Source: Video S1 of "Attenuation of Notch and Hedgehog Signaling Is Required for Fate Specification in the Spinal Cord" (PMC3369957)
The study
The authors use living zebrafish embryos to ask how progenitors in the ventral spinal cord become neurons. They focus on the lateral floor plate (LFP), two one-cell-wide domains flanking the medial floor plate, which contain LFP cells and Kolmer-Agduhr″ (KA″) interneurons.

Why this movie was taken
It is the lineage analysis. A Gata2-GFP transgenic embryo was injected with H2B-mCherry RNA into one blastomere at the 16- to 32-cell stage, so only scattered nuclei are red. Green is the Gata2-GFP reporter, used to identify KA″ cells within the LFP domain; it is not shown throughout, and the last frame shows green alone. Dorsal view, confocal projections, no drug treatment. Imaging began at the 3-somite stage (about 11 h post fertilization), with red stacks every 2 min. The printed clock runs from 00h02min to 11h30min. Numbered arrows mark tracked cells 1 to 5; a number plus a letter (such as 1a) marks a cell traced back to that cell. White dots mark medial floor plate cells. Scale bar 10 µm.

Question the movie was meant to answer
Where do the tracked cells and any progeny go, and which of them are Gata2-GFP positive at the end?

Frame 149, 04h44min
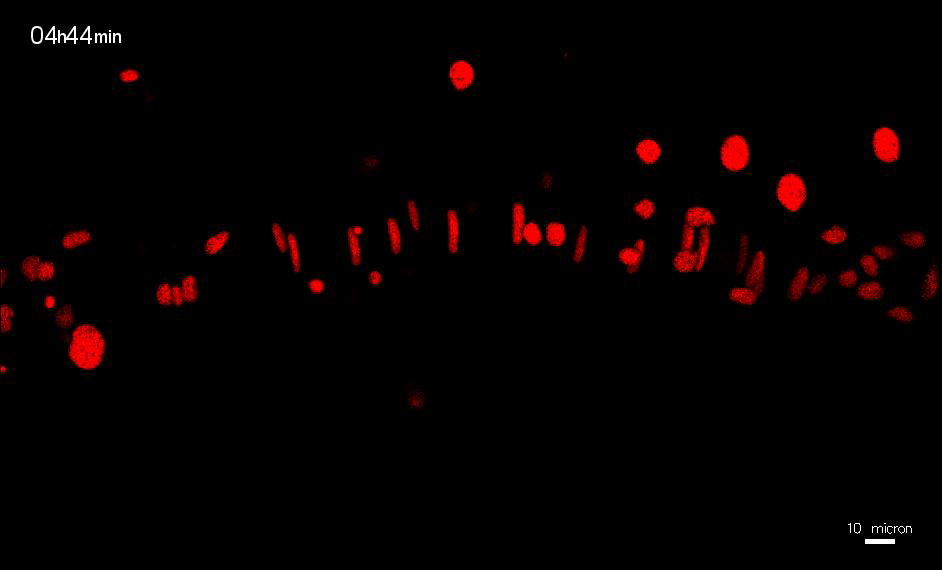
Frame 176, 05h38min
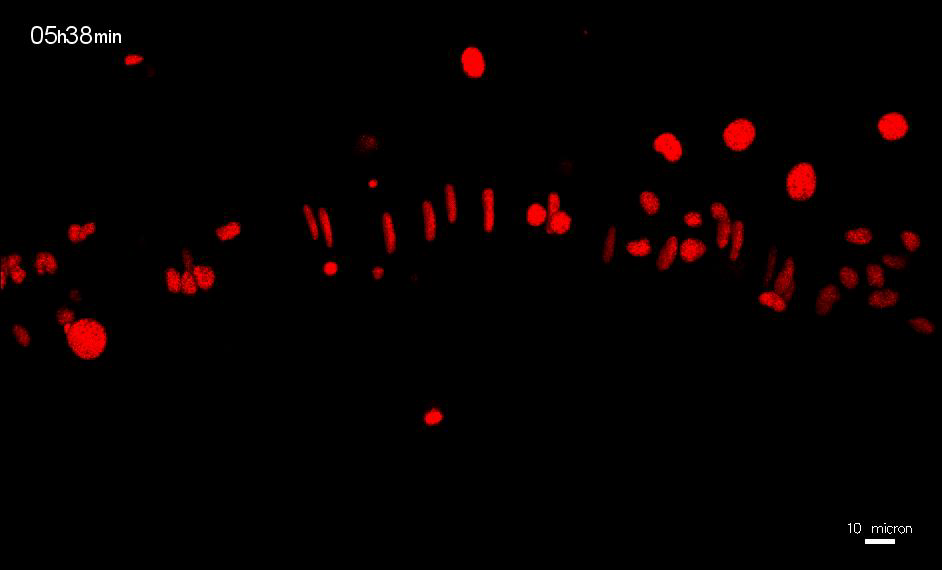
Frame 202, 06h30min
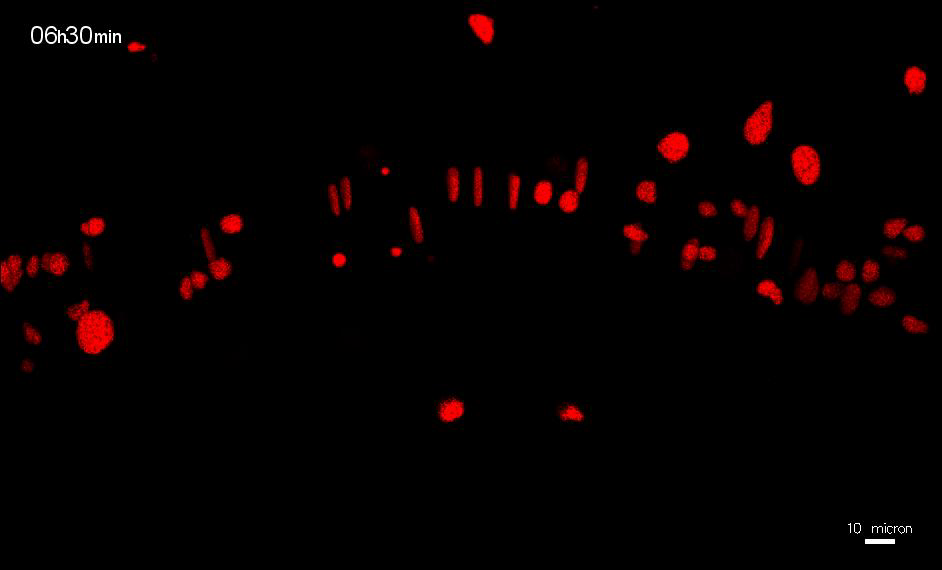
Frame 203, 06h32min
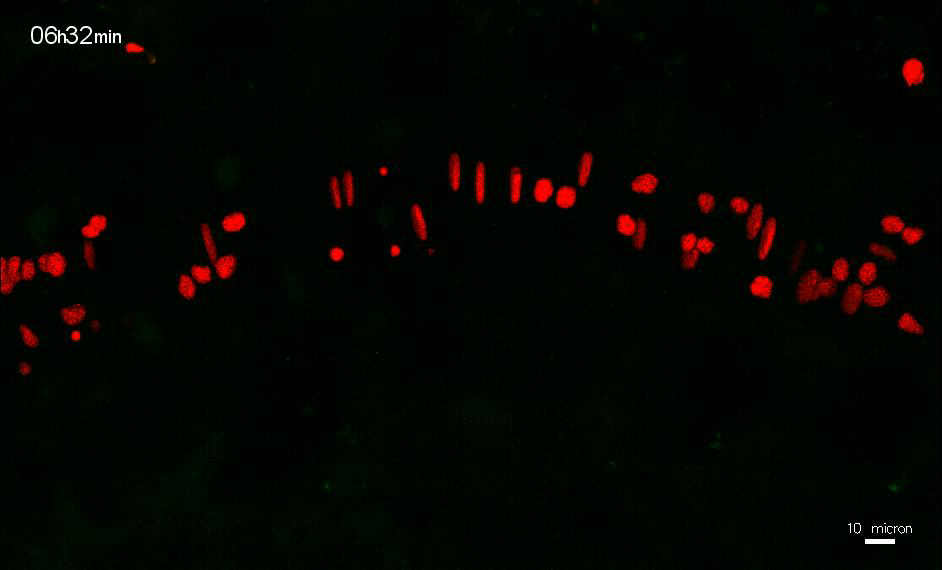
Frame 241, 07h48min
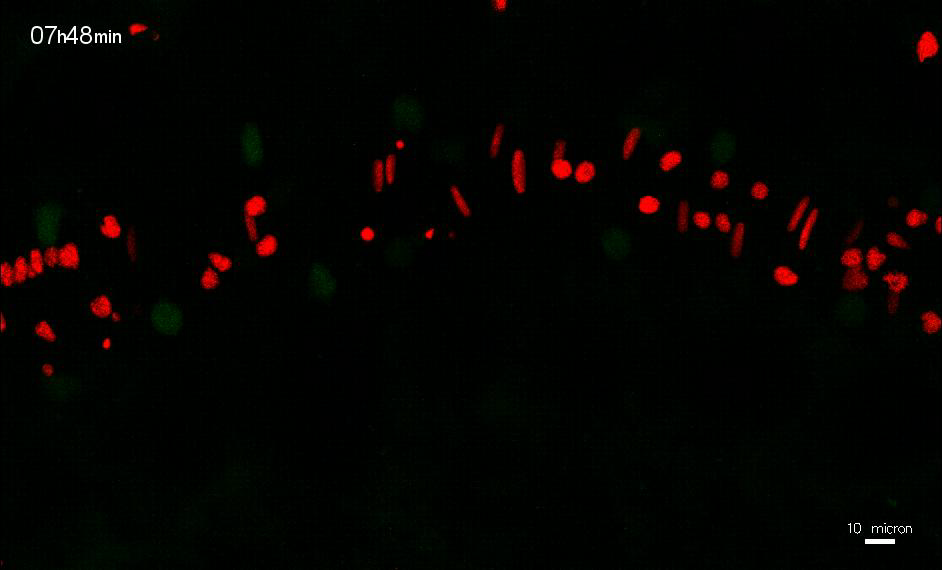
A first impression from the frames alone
Probable notochord slides far past the floor plate for hours. Seen: elongated nuclei advance together with near-constant spacing while round floor plate and LFP nuclei lag. One elongated nucleus approaches, overlaps and passes both medial floor plate nuclei, which barely move, and continues beyond them. Over several hours the relative slip is several cell diameters, on the order of tens of micrometres. Established: the notochord is a Hedgehog source for this domain. Inference: an LFP cell is not paired with a fixed notochord cell but sees a succession of them, which would average out differences between source cells and requires a low-adhesion or remodelling interface. The layer identity is inferred from nuclear shape and overlap.

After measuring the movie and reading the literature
Notochord slides past the floor plate
In one zebrafish embryo, elongated nuclei that probably belong to the notochord, the rod under the spinal cord, slide past the overlying floor plate cells at roughly 7 to 12 micrometres per hour for several hours, about 55 to 60 micrometres in total, a movement already reported at later stages.

What cannot be tested comes first: this movie has no notochord marker or depth information, and the only other movie is a single-time z-stack. Tissue identity, cause and any effect on signalling are therefore inference or untested.

The motion itself is clear. In frames 85-240 all 17 elongated track segments moved right past the dotted medial floor plate pair, at 5.6-12.6 µm/h, while 26 of 32 round segments stayed within 4 µm/h of it. Of the six exceptions, four ran fast; two of those have plausible tracking or position explanations and two do not. Two well-followed nuclei gained 57 and 60 µm between frames 80 and 280, and arc length along the curved midline gives the same answer. Three elongated nuclei crossed the pair, overlapping it without pushing it. Drift cannot do this, and tilt would need an implausible depth gap. The train is only nearly rigid: one gap grew from 13 to 23.5 µm and another shrank.

The fast layer is most probably notochord: Figure 2C brackets it under this field and shows the elongated nuclei, unlabelled, beside the marked cells. Processes of medial GFP cells point left, so the slide is probably tailward.

Slip had a start. In frames 10-80 none of 9 elongated segments exceeded 4 µm/h relative to the pair, though two lagged slightly; four nucleus chains put the change at 2.45-2.71 h, near 13.5 hpf. But this is a statement about the marked pair. Only 3 of 17 early round segments kept with it, the neural layer was stretching, and one elongated nucleus further right lagged its round neighbours. A field-wide switch from coupled to uncoupled is not shown. In the image frame, the change was mainly the floor plate slowing.

The source paper's passages, Figures 1 and 2 and Figures S1 and S2 do not report the slide. The phenomenon is known: Bremer and Granato saw notochord shift caudally past motoneurons from 22 hpf at 3.6-8.9 µm/h, and McLaren and Steventon saw it from 28 somites and reversed it by ablation. What is left as new is an earlier stage and a floor plate reference, in one embryo.

The first reader's claims of Hedgehog averaging and a weak interface are untested; LFP cells also touch a Shh-expressing floor plate that largely keeps pace with them after frame 85. A useful test would image marked notochord, floor plate and vacuoles in 3D from 11 hpf in several embryos.

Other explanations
1) Tilt or bending parallax. For: the embryo curves and images are 3D projections. Against: 57-60 µm is too large for two touching layers; repeated crossings (3); arc length agrees with x. A depth (z) test could not be run. Likelihood 0.03.
2) Stage drift. Against: it moves both layers equally, and slip is relative. Below 0.01.
3) Elongated nuclei are medial floor plate or other neural cells in the same layer. For: no marker. Against: they cross round nuclei without pushing them; fixed MFP nuclei look rounder. Likelihood 0.05.
4) Hypochord or other ventral tissue. For: no depth data. Against: transverse, midline-spanning shape fits stacked notochord cells (established anatomy). Likelihood 0.04.
5) For the start near 2.5 h: a true uncoupling, or simply the end of neural stretching with the MFP pair near the point of no relative motion. The spread of early neural speeds favours keeping the second open; roughly even.

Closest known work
Nearest: PMC5147773 (opened), Bremer and Granato 2016: zebrafish notochord cells shift caudally relative to spinal motoneurons from 22 hpf, 3.6 rising to 8.9 µm/h, 98.6 µm in 14 h. Same: tissues, probable direction, similar rate. Differs: later, motoneurons as reference, coincident with vacuole inflation.
PMC8327291 (opened), McLaren and Steventon 2021: from 28 somites vacuolated notochord moves posteriorly relative to neural tube and somites; ablation reverses it. Same phenomenon, later, with a causal test.
PMC13082785 (opened): tracks progenitors and Shh response with notochord as reference; no slip in passages read.
PMC4256085, PMC11829759, PMC5831764: opened; no such slip in passages read.
PMC7108867 (title and abstract opening only): neural tube to paraxial mesoderm adhesion, another interface.
Left as new: slip several hours earlier (about 13.5-20.5 hpf), measured directly against MFP cells, in one embryo.

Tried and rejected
Rejected: abrupt uncoupling of the whole field, because early neural speeds vary from -22.5 to +21.8 µm/h and one elongated nucleus lagged nearby round ones. Rejected: fully rigid rod, because two spacings changed. The automatic local slip measure was sparse and mixed early, and is used for sign after frame 121 only. E22's slowing after frame 250 was not interpreted. Repeat in Video S2 was impossible.

